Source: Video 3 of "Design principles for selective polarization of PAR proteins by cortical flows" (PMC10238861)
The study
The authors track single molecules and clusters of PAR proteins at the membrane of living one-cell C. elegans embryos. They compare this motion with the flow of the underlying actomyosin cortex, which during polarity establishment generally runs from posterior to anterior, and ask what makes a protein segregate.

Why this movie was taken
To look at PAR proteins other than PAR-3. Three labelled panels, left to right: Halo fusions to PAR-1, PAR-2 and PAR-6. Halo-tagged protein is sparsely labelled with a fluorescent Halo ligand, so that individual molecules can be followed as bright spots (greyscale). Near-TIRF imaging of the cortex, during the polarity establishment phase. Myosin (NMY-2) was imaged in parallel for the analysis but is not displayed. Scale bar 10 µm (right panel). No clock is printed; the methods give 100 ms between single-molecule frames, but whether every frame is kept here is not stated. The anterior-posterior orientation of the panels is not stated.

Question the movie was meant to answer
How do single molecules of each protein move at the cortex in this period, is there any net direction, and do the three proteins differ?

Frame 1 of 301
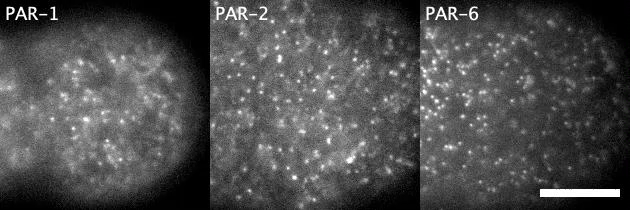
Two opposing groups of PAR proteins are dividing up the membrane of the one-cell embryo. From other work, PAR-6 acts with PAR-3, CDC-42 and the kinase PKC-3 at the anterior, while PAR-2 and the kinase PAR-1 occupy the posterior; PKC-3 phosphorylates PAR-1 and PAR-2 to drive them off the membrane, and PAR-1 phosphorylates PAR-3 in return. All three exchange with the cytoplasm. Beneath them, actomyosin contraction pulls the cortex generally toward the anterior. The experiment asks whether single molecules are carried by that flow, or mostly diffuse and unbind before it moves them far.

Each protein is already at the cortex as discrete spots over a haze, probably cytoplasmic or fast-moving molecules. PAR-6 is uneven, denser and brighter away from the rounded pole but still present near it, so its segregation looks under way and that pole is probably posterior. PAR-2 spots spread across its field, with a few brighter patches that may be several molecules together. PAR-1 spots dot a rounded lobe beside a narrowing, possibly the pseudocleavage furrow, in which case this lobe is probably posterior. Because labelling is sparse, spot numbers cannot be compared between proteins, and one frame cannot reveal motion.

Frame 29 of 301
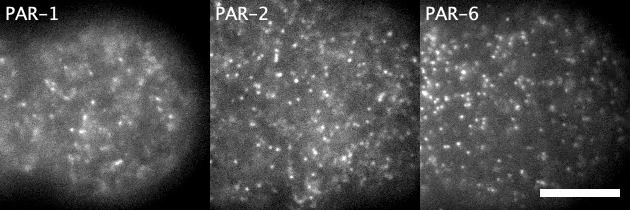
All three PAR proteins are exchanging at the membrane, while the molecules that stay bound are carried away from the rounded pole. PAR-2 moves farthest: its long-lived spots shift about 0.4 µm, near 0.6 µm toward the pole end of its field and 0.2 µm at the other end. PAR-6 spots, and the few PAR-1 spots that last, shift about 0.15 µm; PAR-1 also moves 0.2-0.3 µm sideways. If that pole is posterior, as PAR-6's lasting enrichment away from it suggests, the drift points anteriorly. If every 100 ms frame is kept, PAR-2 moves at about 0.14 µm/s, close to published cortical flow of 7 µm/min (PMC5563072).

Meanwhile spots disappear and others appear between the survivors. That fits binding and release, though bleaching, blinking and movement out of focus also change spot numbers.

Spots moving together would be expected if the cortex carries molecules of both PAR groups, including the posterior proteins away from their own domain. Carriage alone would then not explain segregation; selective binding and removal probably matter too. PAR-2's graded drift, and a PAR-1 lobe whose outline does not follow its spots, argue against whole-embryo movement. Separate embryos may flow at different speeds, so this is no ranking of the proteins.

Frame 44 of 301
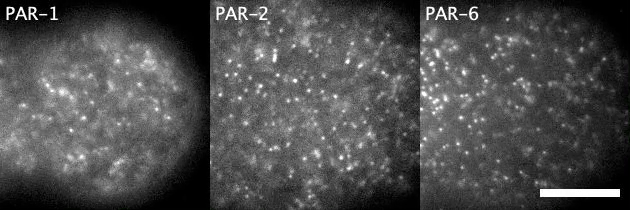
PAR proteins keep being carried slowly away from the rounded pole while molecules arrive, leave and regroup around them. Long-lived PAR-2 spots shift about 0.2 µm, more near the pole than far from it, and three quarters move that way. PAR-1 spots shift about 0.1 µm away from the pole and as much sideways; PAR-6 moves less than 0.1 µm in the same direction. Each single displacement is close to what diffusion could give, but agreement among dozens of spots is not. If every 100 ms frame is kept, PAR-2 moves at about 0.13 µm/s, as expected for molecules riding cortical flow.

Local exchange is most visible in PAR-1. Two neighbouring PAR-1 spots start side by side; one fades within roughly ten frames while the other stays. Another PAR-1 spot appears and has nearly gone by the end, and a faint arc gives way to a compact bright patch. The losses fit unbinding, but bleaching or blinking would look the same. The patch could be several molecules gathering or a small piece of membrane moving closer to the coverslip.

PAR-6 stays enriched away from the pole, so neither turnover nor carriage has visibly altered its distribution.

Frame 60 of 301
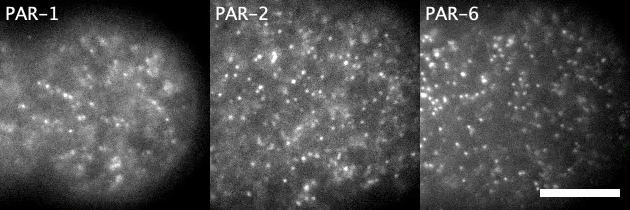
PAR-1 keeps turning over and rearranging locally while its surviving molecules creep away from the rounded pole. The compact PAR-1 patch noted earlier opens into a row of separate spots beside the narrowing. That favours several molecules or small clusters lying along a shared line, perhaps a membrane fold or cortical structure, though without a membrane or actin marker this is a guess. One nearby spot becomes two, so some bright spots are probably more than one molecule. A new PAR-1 spot emerges and lasts until the end, while two toward the lobe's side fade early, by unbinding, bleaching or loss of focus.

Long-lived PAR-1 spots shift about 0.15 µm away from the pole and about as far sideways, farther in the pole half of the lobe; very few move back. PAR-2 spots across their field drift about 0.2 µm the same way, and PAR-6 about 0.1 µm. Carriage by a shared cortical flow explains this better than independent diffusion. PAR-6 remains enriched away from the pole while one group breaks into dimmer, separate spots. The embryos differ in speed, but whether the proteins do cannot be told.

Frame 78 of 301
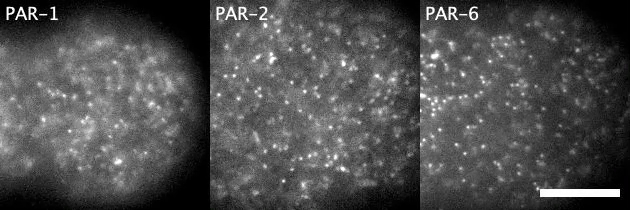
PAR-2 now gives a clear sign of being carried. Its persistent spots, several microns apart, keep nearly the same arrangement while drifting gradually about 0.25 µm away from the rounded pole. Such shared, steady motion is not expected of independently diffusing molecules. If every 100 ms frame is kept, it equals roughly 0.13 µm/s, similar to published cortical flow. Spots nearer the pole move about 0.3 µm and those farther away about 0.15 µm, which a rigid shift of the embryo would not produce. PAR-2 therefore probably rides the cortex out of its presumed posterior domain, although myosin is not shown.

PAR-2 also turns over: one spot fades and is lost while its neighbours persist, by unbinding or bleaching. A bright PAR-2 patch resolves into separate lobes, so it probably holds several molecules.

PAR-1 and PAR-6 share the direction at lower speed. PAR-1 spots shift about 0.15 µm away from the pole, with more scatter, as one loose group becomes a compact bright spot and a brief streak appears mid-lobe. PAR-6 spots shift about 0.1 µm and the protein stays enriched away from the pole. Each protein is in a separate embryo, so these speeds may reflect the embryo rather than the protein.

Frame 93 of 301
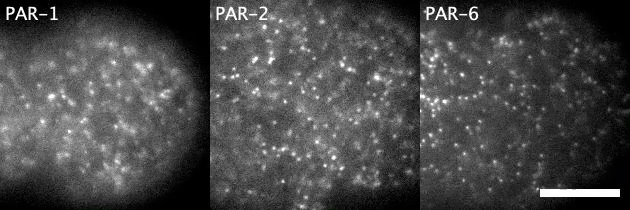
PAR-1 is being carried slowly while it remodels. Its long-lived spots shift about 0.1-0.15 µm away from the rounded pole, but unevenly: several stay within 0.1 µm while many move 0.2-0.3 µm. Around them the brightest patch fades stepwise into a dim group, as expected if several molecules unbind or bleach in turn. New patches brighten toward the lobe's margin, and a short tail grows beside a stationary spot. This probably reflects local gathering or changing membrane contact, since nothing is seen travelling into these sites.

PAR-2 keeps its common drift: spots move about 0.2 µm away from the pole, again farther near the pole than away from it. This non-uniform drift argues against a rigid shift of the embryo and fits a cortex flowing faster in some places than others. An elongated PAR-2 patch also disappears.

PAR-6 holds its row of spots, which shift less than 0.1 µm in the same direction. Its haze drops suddenly across the whole field while the spots keep their brightness, so this is a change of illumination or focus, not loss of PAR-6 from the membrane. The embryos may be at different flow phases, so speed differences cannot be assigned to the proteins themselves.

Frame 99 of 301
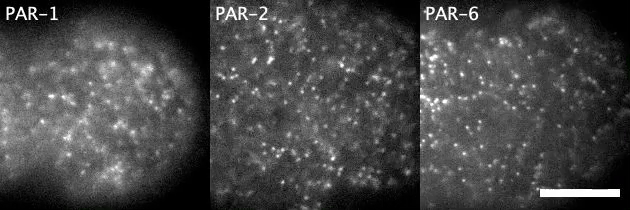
PAR-2 on the membrane changes mainly by loss and local regrouping here, since only about 0.6 s passes if every frame is kept. One PAR-2 spot fades to near background within its patch of persistent neighbours, as single-molecule unbinding or bleaching would produce. The brightest upper patch dims and spreads into an elongated group, which fits a cluster losing or rearranging molecules. PAR-2's haze falls by about a fifth across the whole field within a few frames, while steady spots lose only about a twentieth of their brightness. That is too sudden and uniform for exchange or gradual bleaching, and is probably a change of illumination or focus, so small dimmings here say little about binding.

PAR-2 still creeps away from the rounded pole. Over a hundred spots together shift about 0.07 µm, which matches the 0.12 µm/s seen before, although each shift alone is at the limit of measurement.

PAR-1 keeps remodelling: its bright spot near the narrowing dims in place, and its marginal group loosens, with hardly any net movement. PAR-6's spots move only a few hundredths of a micron and its haze recovers, while its enrichment away from the pole persists.

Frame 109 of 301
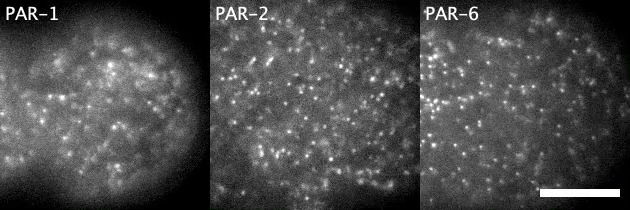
PAR-2's drift over this interval is graded, as expected if it rides a cortex being compressed rather than sliding as one sheet. Long-lived PAR-2 spots nearer the rounded pole move about 0.2 µm away from it, while those toward the opposite side shift about 0.1 µm or less, so the two sets draw slightly closer. Actomyosin contraction could produce such convergence, and a rigid embryo shift could not. However, the displacements are small and myosin is not shown.

PAR-2 also regroups locally. One loose pair becomes a triplet, by a molecule binding or a dim neighbour brightening, and a bright patch extends into a short beaded row, supporting its being several molecules. Its haze returns to the earlier level by the end, so the previous fall was not bleaching.

PAR-1's group near the lobe margin thins to a few spots, through unbinding, bleaching or loss of focus, while a steady pair near the narrowing barely moves. PAR-6 holds most of its spots in place, though one compact group opens into a row. Pooled over many spots, both still edge away from the pole, by about 0.07 µm for PAR-1 and 0.05 µm for PAR-6, too little to see in any one spot.

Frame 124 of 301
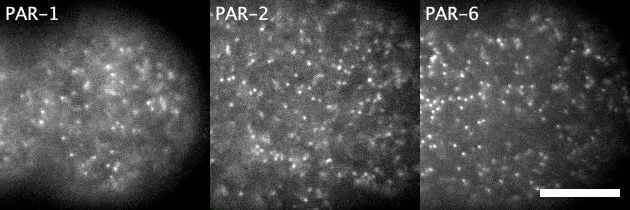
PAR-2 molecules keep drifting on a cortex that probably flows and compresses at once. Long-lived PAR-2 spots shift about 0.2 µm away from the rounded pole, close to 0.3 µm near it and about half that farther away. They also share a sideways shift of about 0.1 µm. Two spots that move sideways by about 0.3 µm, toward a clustered PAR-2 patch, therefore go the way most of the field goes. Focal actomyosin contraction may add to their movement, as may diffusion, and myosin is not shown. Rotational cortical flow, known in this zygote (PMC4269833), could give the shared part.

The patch itself reorganises: its paired spots separate, a nearby dim spot brightens at its edge, and a streak grows beside it, perhaps a membrane fold or ruffle. Elsewhere several isolated PAR-2 spots fade out while neighbours persist, by unbinding or bleaching.

PAR-1's bright upper group dims as another gathers near the lobe margin, without visible transport between them, favouring local exchange or changing membrane contact. Its steady spots shift about 0.13 µm away from the pole. PAR-6 turns over, moves about half as far, and remains enriched away from the pole, with more spots strung into a row.

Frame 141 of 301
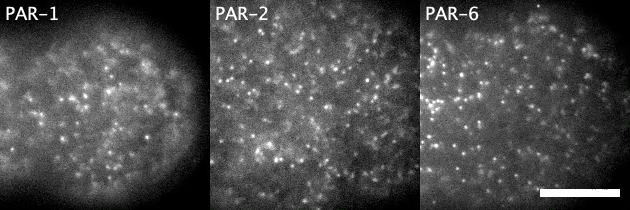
PAR-1 is being carried more sideways than away from the rounded pole here. Its long-lived spots shift about 0.15 µm across the presumed axis, in a shared sense, and under 0.1 µm along it; a few move 0.3 µm or more both ways. The lobe's outline shows no matching shift, so local cortical flow is likelier than embryo movement.

Local exchange still changes PAR-1 more than drift does. A diffuse PAR-1 patch condenses into a bright spot as its neighbours brighten, while another spot fades away. A new PAR-1 spot emerges at the end of a brief streak, brightens and stays put, as expected after binding. The ridge forming along the lobe margin is probably membrane folding.

PAR-2 moves fastest so far: about five in six long-lived spots drift more than 0.1 µm away from the pole, typically 0.25 µm, or about 0.15 µm/s if every frame is kept. Spots nearer the pole again lead, so PAR-2 continues to be gathered as well as carried. The lower PAR-2 patch compacts into a cluster. PAR-6's spots move about 0.1 µm the same way, and its enrichment persists.

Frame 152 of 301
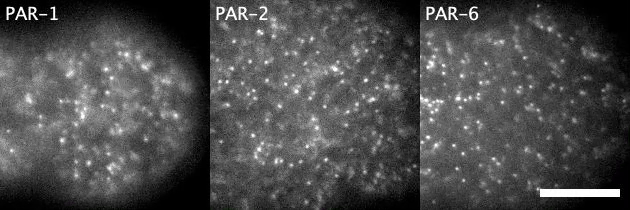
PAR-1 is briefly rearranged into a line across its lobe beside the narrowing. Loose PAR-1 patches reshape into a narrow beaded column running across the presumed axis, perhaps along a membrane fold or cortical structure. Lower in that column, two spots on its pole side shift about 0.3-0.5 µm away from the pole while one opposite moves about 0.2-0.3 µm toward it. Local contraction could draw them together, but so could diffusion, and PAR-1 in the lobe as a whole does not converge. Its long-lived spots instead shift about 0.1 µm away from the pole and nearly 0.2 µm sideways in a common sense, as cortical flow with a rotational component would carry them. Neither membrane nor myosin is shown.

Turnover accompanies this: a bright PAR-1 group dims into a thin string, through unbinding, bleaching or lost focus, while a diffuse arc compacts into one patch.

PAR-2's lower cluster loosens as a short row brightens nearby. Its steady spots still drift away from the pole, but by only about 0.1 µm, roughly half the previous speed. PAR-6's spots move about 0.05 µm the same way, and its enrichment away from the pole hardly changes.

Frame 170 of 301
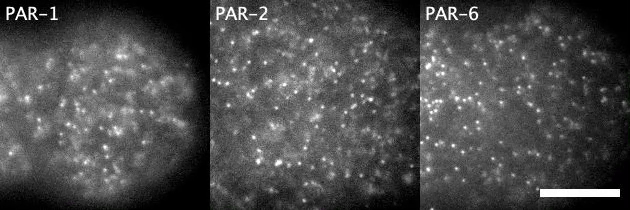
PAR-1's beaded column beside the narrowing breaks up within about six frames, so it was probably a brief gathering of molecules or short-lived membrane contact.

PAR-1 now moves more coherently. Its long-lived spots, several microns apart, shift sideways together by about 0.3 µm and about 0.15 µm away from the pole; those nearer the pole move 0.2 µm away from it, and one moves about 0.7 µm in total. Rotational cortical flow, known from other work in this zygote (PMC4269833), could carry molecules sideways. The lobe's outline does not move with them, which argues against a turning or sliding embryo.

Exchange continues: one PAR-1 spot fades beside a surviving neighbour, a bright upper patch dims, and another patch separates into spots and then tightens.

PAR-2 spots drift about 0.15 µm away from the pole, slightly over 0.2 µm near it, and about 0.1 µm sideways in the same sense as PAR-1, while the lower cluster loses members as two survivors brighten. PAR-6's steady spots shift about 0.1 µm away from the pole and its enrichment persists.

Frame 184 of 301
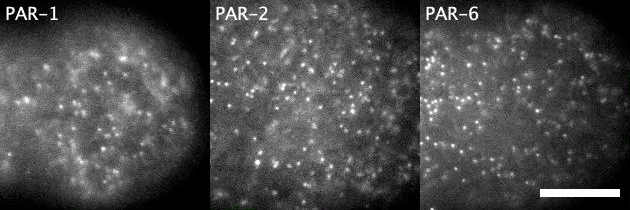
PAR-1 is still being exchanged one molecule or small group at a time, while the molecules that stay bound move weakly together. In mid-lobe, one of two neighbouring PAR-1 spots vanishes within about five frames while the other persists. Another fades near the narrowing, and a bright group loosens into dim spots, through unbinding or bleaching. A blurred spot resolves into two, of which one brightens as the other dims, again suggesting that some spots hold several molecules.

Surviving PAR-1 spots typically shift about 0.15 µm away from the pole and as much sideways, in the same sense as before, but the brightest one beyond the narrowing stays within 0.1 µm. This unevenness favours local cortical flow over rigid embryo movement. Hazy PAR-1 arcs replace the earlier streak at the lobe margin, probably changing membrane folds or contact.

PAR-2's drift has slowed to about 0.07 µm/s if every frame is kept, half its speed at the start. Its spots still favour the direction away from the pole, moving almost 0.2 µm near it and hardly at all farther off. PAR-6 moves about 0.07 µm the same way and stays enriched away from the pole.

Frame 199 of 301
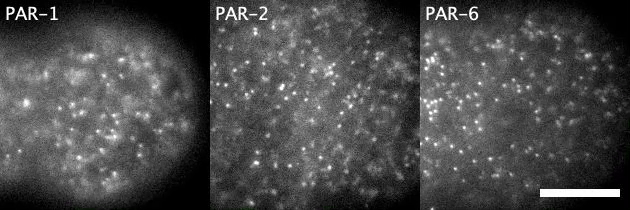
PAR-1 and PAR-2 are both being carried away from the rounded pole here. PAR-1's drift is its steadiest so far: seven in ten long-lived spots move more than 0.1 µm away from the pole, typically almost 0.2 µm, and as much sideways. That is about 0.12 µm/s along the axis if every frame is kept. PAR-2's drift picks up again to about 0.1 µm/s: dozens of spots scattered over its field shift about 0.15 µm, and the fastest about 0.6 µm. Molecules carried slowly by the cortex would move like this.

Individual behaviour overlies the drift. One PAR-2 spot moves steadily sideways by more than 0.5 µm, against the field's weak sideways drift, brightening and then fading; diffusion or local flow could move it. A diffuse PAR-2 patch gives way to a discrete spot that stays nearly in place, perhaps a molecule settling onto the membrane. A lower spot disappears late, by unbinding or bleaching.

In PAR-1, a hazy mid-lobe patch and a streak near the narrowing give way to discrete spots, so membrane contact or binding is still changing locally. PAR-6 stays enriched away from the pole and drifts only about 0.05 µm the same way.

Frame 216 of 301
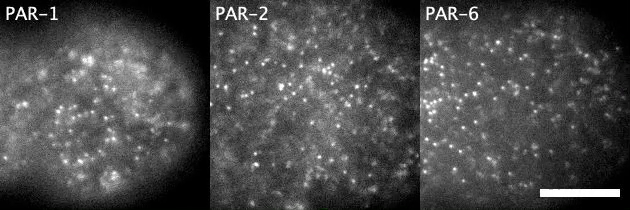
PAR-1 moves together but unevenly: most long-lived spots shift about 0.15 µm away from the pole and 0.2 µm sideways, while some neighbours go their own way. Two mid-lobe PAR-1 spots draw together from about 1.5 to 1 µm, mostly because the one farther from the pole moves about 0.4 µm poleward, before its partner fades. Local cortical contraction or independent diffusion could explain this pair; rigid embryo movement alone could not.

New PAR-1 spots also brighten and stay near where they appear, as expected after binding. A bright upper group compacts and intensifies, while a hazy patch and an arc strengthen, then disperse, probably through changing membrane contact. The brightest spot beyond the narrowing dims and resolves into two, so it probably held several molecules.

PAR-2's steady spots shift about 0.1 µm away from the pole, a slow phase of its drift. PAR-6 moves just as far: half its long-lived spots shift more than 0.1 µm away from the pole and few move back, so it too is carried, although its enrichment there is already strong and does not visibly change.

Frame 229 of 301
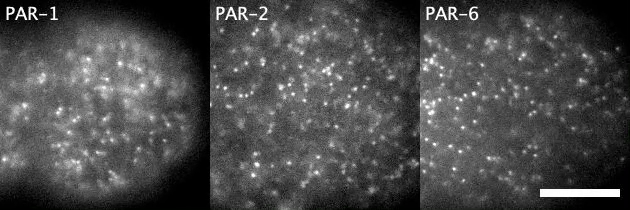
PAR-2 is turning over on a cortex that carries it slowly here. In the half of its field farther from the rounded pole, long-lived PAR-2 spots, including a close triplet and the brightest cluster, hardly move. Nearer the pole they still shift about 0.15 µm away from it, so flow has weakened without stopping; overall PAR-2 moves at about 0.06 µm/s if every frame is kept. One PAR-2 spot drifts about 0.4 µm, fading as it goes; diffusion could explain one such track.

Local arrival is clearer. A new PAR-2 spot brightens beside the lower cluster and stays put, as expected after binding. Two blurred PAR-2 patches sharpen into discrete spots, and a diffuse line shrinks to a short remnant, perhaps as molecules settle or membrane contact changes.

PAR-1 loses its compact upper group, while its lower hazy patch opens into separate spots and its marginal arc disperses. New PAR-1 spots emerge from the upper haze. Those that persist keep moving, by just over 0.1 µm both away from the pole and sideways. PAR-6's spots shift about 0.05 µm and its enrichment barely changes.

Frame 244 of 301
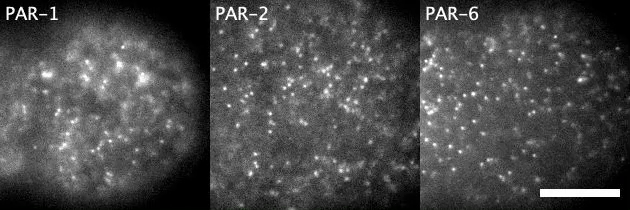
PAR-1 gathers again in the upper part of its lobe, while the PAR-1 molecules around it drift together. An isolated PAR-1 spot is lost early there; nearby haze then strengthens steadily into one of the brightest patches in the lobe, and a long-lived spot beside it brightens and broadens. No spots are seen travelling in, so local binding, clustering of dim molecules or a piece of membrane nearing the coverslip are all possible.

Across the lobe, persistent PAR-1 spots several microns apart shift about 0.2 µm away from the rounded pole and somewhat less sideways; three quarters move that way and almost none go back. That is roughly 0.13 µm/s if every frame is kept, as expected for molecules on flowing cortex, and the lobe's outline does not follow them. A PAR-1 streak in the lower lobe gives way to a beaded row of discrete spots, while the bright spot beyond the narrowing fades into haze.

PAR-2's spots still shift almost 0.2 µm away from the pole near it, but barely move farther off, as one brightens. PAR-6 creeps about 0.05 µm the same way and stays enriched away from the pole.

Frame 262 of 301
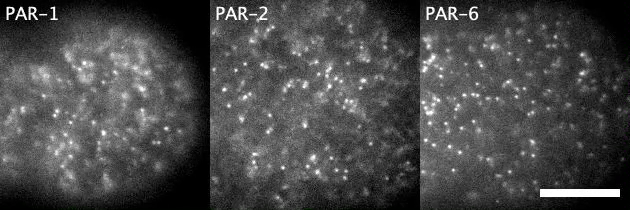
PAR-1 is carried more strongly here than at any time before. Over six in seven of its long-lived spots move more than 0.1 µm away from the rounded pole, typically 0.25 µm, or about 0.14 µm/s if every frame is kept. The shift is equal in the two halves of the lobe, while the lobe's outline stays where it was, so the cortex probably slides as a sheet beneath a stationary embryo. PAR-1 also regroups: its upper gathering fades into dim patches, so it was short-lived, and the bright patch beyond the narrowing stretches out and then blurs.

PAR-2 drifts about half as far and turns over. In the lower part of its field, two new PAR-2 spots appear and then persist, moving little, as expected after binding. One long-lived spot drifts about 0.4 µm away from the pole while brightening and broadening, perhaps gaining molecules; its close neighbour moves less than 0.2 µm, slightly poleward. A PAR-2 pair tightens into one compact spot, while the brightest member of the lower cluster disperses into haze. A curved streak appears and vanishes, probably a brief membrane fold or contact.

PAR-6 moves less than 0.1 µm and stays enriched away from the pole.

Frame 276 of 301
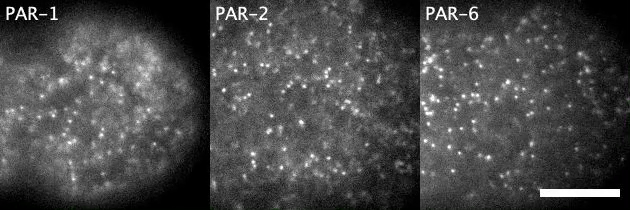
PAR-1 is both exchanging locally and being carried slowly. Its long-lived spots move about 0.15 µm away from the rounded pole, many by 0.2-0.4 µm, but some hardly at all. That is roughly 0.12 µm/s if every frame is kept, and the unevenness fits local cortical flow better than rigid embryo movement. The sideways drift has now died away.

A dark cleft opens from the narrowing into the upper lobe. It is probably membrane lifting off the coverslip as the pseudocleavage furrow or a ruffle folds inward, though no membrane marker shows it. Beside it, a diffuse PAR-1 patch condenses within a few frames into a discrete spot that persists, perhaps by binding or clustering. The brightest mid-lobe spot elongates and resolves into two, so it was probably more than one molecule. A patch on the pole side fades rapidly late on, and one of a close pair is lost, through unbinding, bleaching or lost focus.

PAR-2's spots shift about 0.13 µm away from the pole as two brighten and the lower cluster breaks up. PAR-6's group near the pole dims; its other spots move about 0.07 µm the same way and its enrichment persists.

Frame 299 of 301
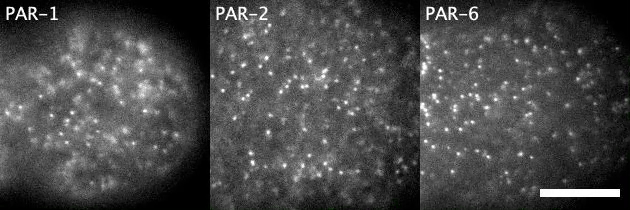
All three PAR proteins are carried away from the rounded pole in this interval. PAR-2's drift recovers most: two thirds or more of its long-lived spots move that way, typically 0.25-0.3 µm and about 0.4 µm near the pole. If every frame is kept, that is about 0.13 µm/s, its early speed again, so the slower spell between was a pause rather than an end. Known flow in this zygote pulses with a period near 30 s (PMC6226289), which could produce such a pause. Four PAR-1 spots in the mid-lobe keep their spacing while drifting about 0.35 µm, and PAR-1 as a whole moves about 0.2 µm with little sideways component. PAR-6 moves about 0.1 µm.

Exchange continues during the drift. One of a close PAR-1 pair is lost late, and the mid-lobe doublet merges, then fades almost completely. New spots brighten and barely move. The patch beside the cleft spreads into a streak, and a branching line above breaks into spots, probably transient membrane contact along the fold. PAR-2 loses its bright central spot within four frames, by unbinding or bleaching.

PAR-6's enrichment persists. Carriage of PAR-1 and PAR-2 away from their presumed domain, without visible redistribution, fits turnover limiting transport, but myosin is not shown.

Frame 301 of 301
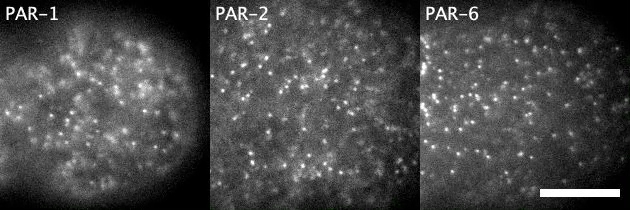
None of the three PAR proteins visibly changes its distribution in these last two frames. If every 100 ms frame is kept, only 0.2 s passes, and a cortex flowing at 0.1-0.15 µm/s would carry a molecule just 0.02-0.03 µm. PAR-1's long-lived spots mostly stay within about 0.06 µm, so they neither support nor weaken the slow drift described before. Their stillness does show that these molecules are not diffusing freely; they are probably held by the cortex, by clustering or by strong membrane binding, whereas any faster molecules would blur into the haze. A few PAR-1 and PAR-2 spots dim slightly, within the range of flicker.

Over the whole movie, long-lived spots of all three proteins move away from the rounded pole, toward the presumed anterior, amid constant local exchange. Spots followed for most of it travel roughly 1-3 µm for PAR-1, 1-6 µm for PAR-2 and 1-2.5 µm for PAR-6. Carriage by the cortex is therefore common to both PAR groups. PAR-6's lower speed cannot be assigned to the protein, because each panel is a different embryo and neither myosin nor flow phase is shown.

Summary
PAR polarity depends on proteins that bind the membrane briefly and exclude one another, above an actomyosin cortex that generally flows anteriorly. All three proteins formed spots at the cortex throughout, appearing and fading through binding, unbinding, bleaching or focus changes. Most trackable spots lasted a second or two; some lasted the whole movie, 30 s if every 100 ms frame is kept.

Long-lived spots of all three proteins drifted away from the rounded, presumably posterior pole from beginning to end. PAR-2 moved at about 0.13-0.15 µm/s until about 14 s, slowed to 0.06-0.10 µm/s, then recovered at 28-30 s (frames 276-299). PAR-1 moved at about 0.05-0.14 µm/s, fastest at 24-26 s (244-262), with a sideways component of similar size that faded after 26 s. PAR-6 moved at about 0.05 µm/s. Spots tracked for most of the movie travelled roughly 1-3 µm (PAR-1), 1-6 µm (PAR-2) and 1-2.5 µm (PAR-6).

PAR-6 was enriched away from that pole from the start and stayed so. No protein visibly redistributed, as expected if exchange offsets slow carriage or if 30 s is too short. Brief falls in PAR-6 and PAR-2 haze near 9-11 s spared the spots and recovered, so they were changes of illumination or focus.

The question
Long-lived molecules or clusters of all three proteins combine local jitter with slow net drift toward the presumed anterior. Directions agree. Nearly every spot followed for 15 s or more moved the same way, which diffusion alone cannot give. PAR-1's lobe outline stayed put while its spots moved microns, and PAR-2 spots nearer the pole moved more than twice as fast as those far from it, so embryo movement does not explain it. The speeds are near or below published cortical flow of about 7 µm/min (PMC5563072). All three proteins therefore probably ride the cortex, PAR-1 and PAR-2 away from their own domain, so direction of carriage cannot explain why they segregate differently; where molecules bind and how long they stay probably matters.

The proteins differed in speed, but each panel is a separate embryo at an unknown flow phase, so this is no evidence of different coupling. Orientation is inferred, myosin is hidden, and fast or brief molecules blur into haze.

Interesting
1. Compression of the PAR-2 field. Drift fell steadily from about 0.13 µm/s near the pole to 0.05 µm/s far from it, so the spots draw together by about 0.5% per second. Converging cortical flow would do this. Confidence is high for the gradient, moderate for the cause. Test by tracking PAR-2 and NMY-2 together and comparing their velocity gradients.

2. Sideways movement. PAR-1, and more weakly PAR-2 and PAR-6, shifted across the presumed axis in one shared sense. Chiral counter-rotating flow, known in this zygote at comparable speeds (PMC4269833), could do this. Confidence is moderate; the sense of rotation depends on an image orientation that is not stated. Test by imaging NMY-2 with PAR-1 over the whole embryo, looking for opposite rotation in the anterior half.

3. Short-lived PAR-1 gatherings. Patches and beaded lines formed and dispersed within seconds (152-170, 244-262), some bright spots resolved into two (60, 184, 276), and a dark cleft opened beside the narrowing (262-276). PAR-1 may cluster briefly, or folding membrane may near and leave the coverslip. The gatherings are clear but their cause is not. Test with a membrane marker and by counting bleaching steps.

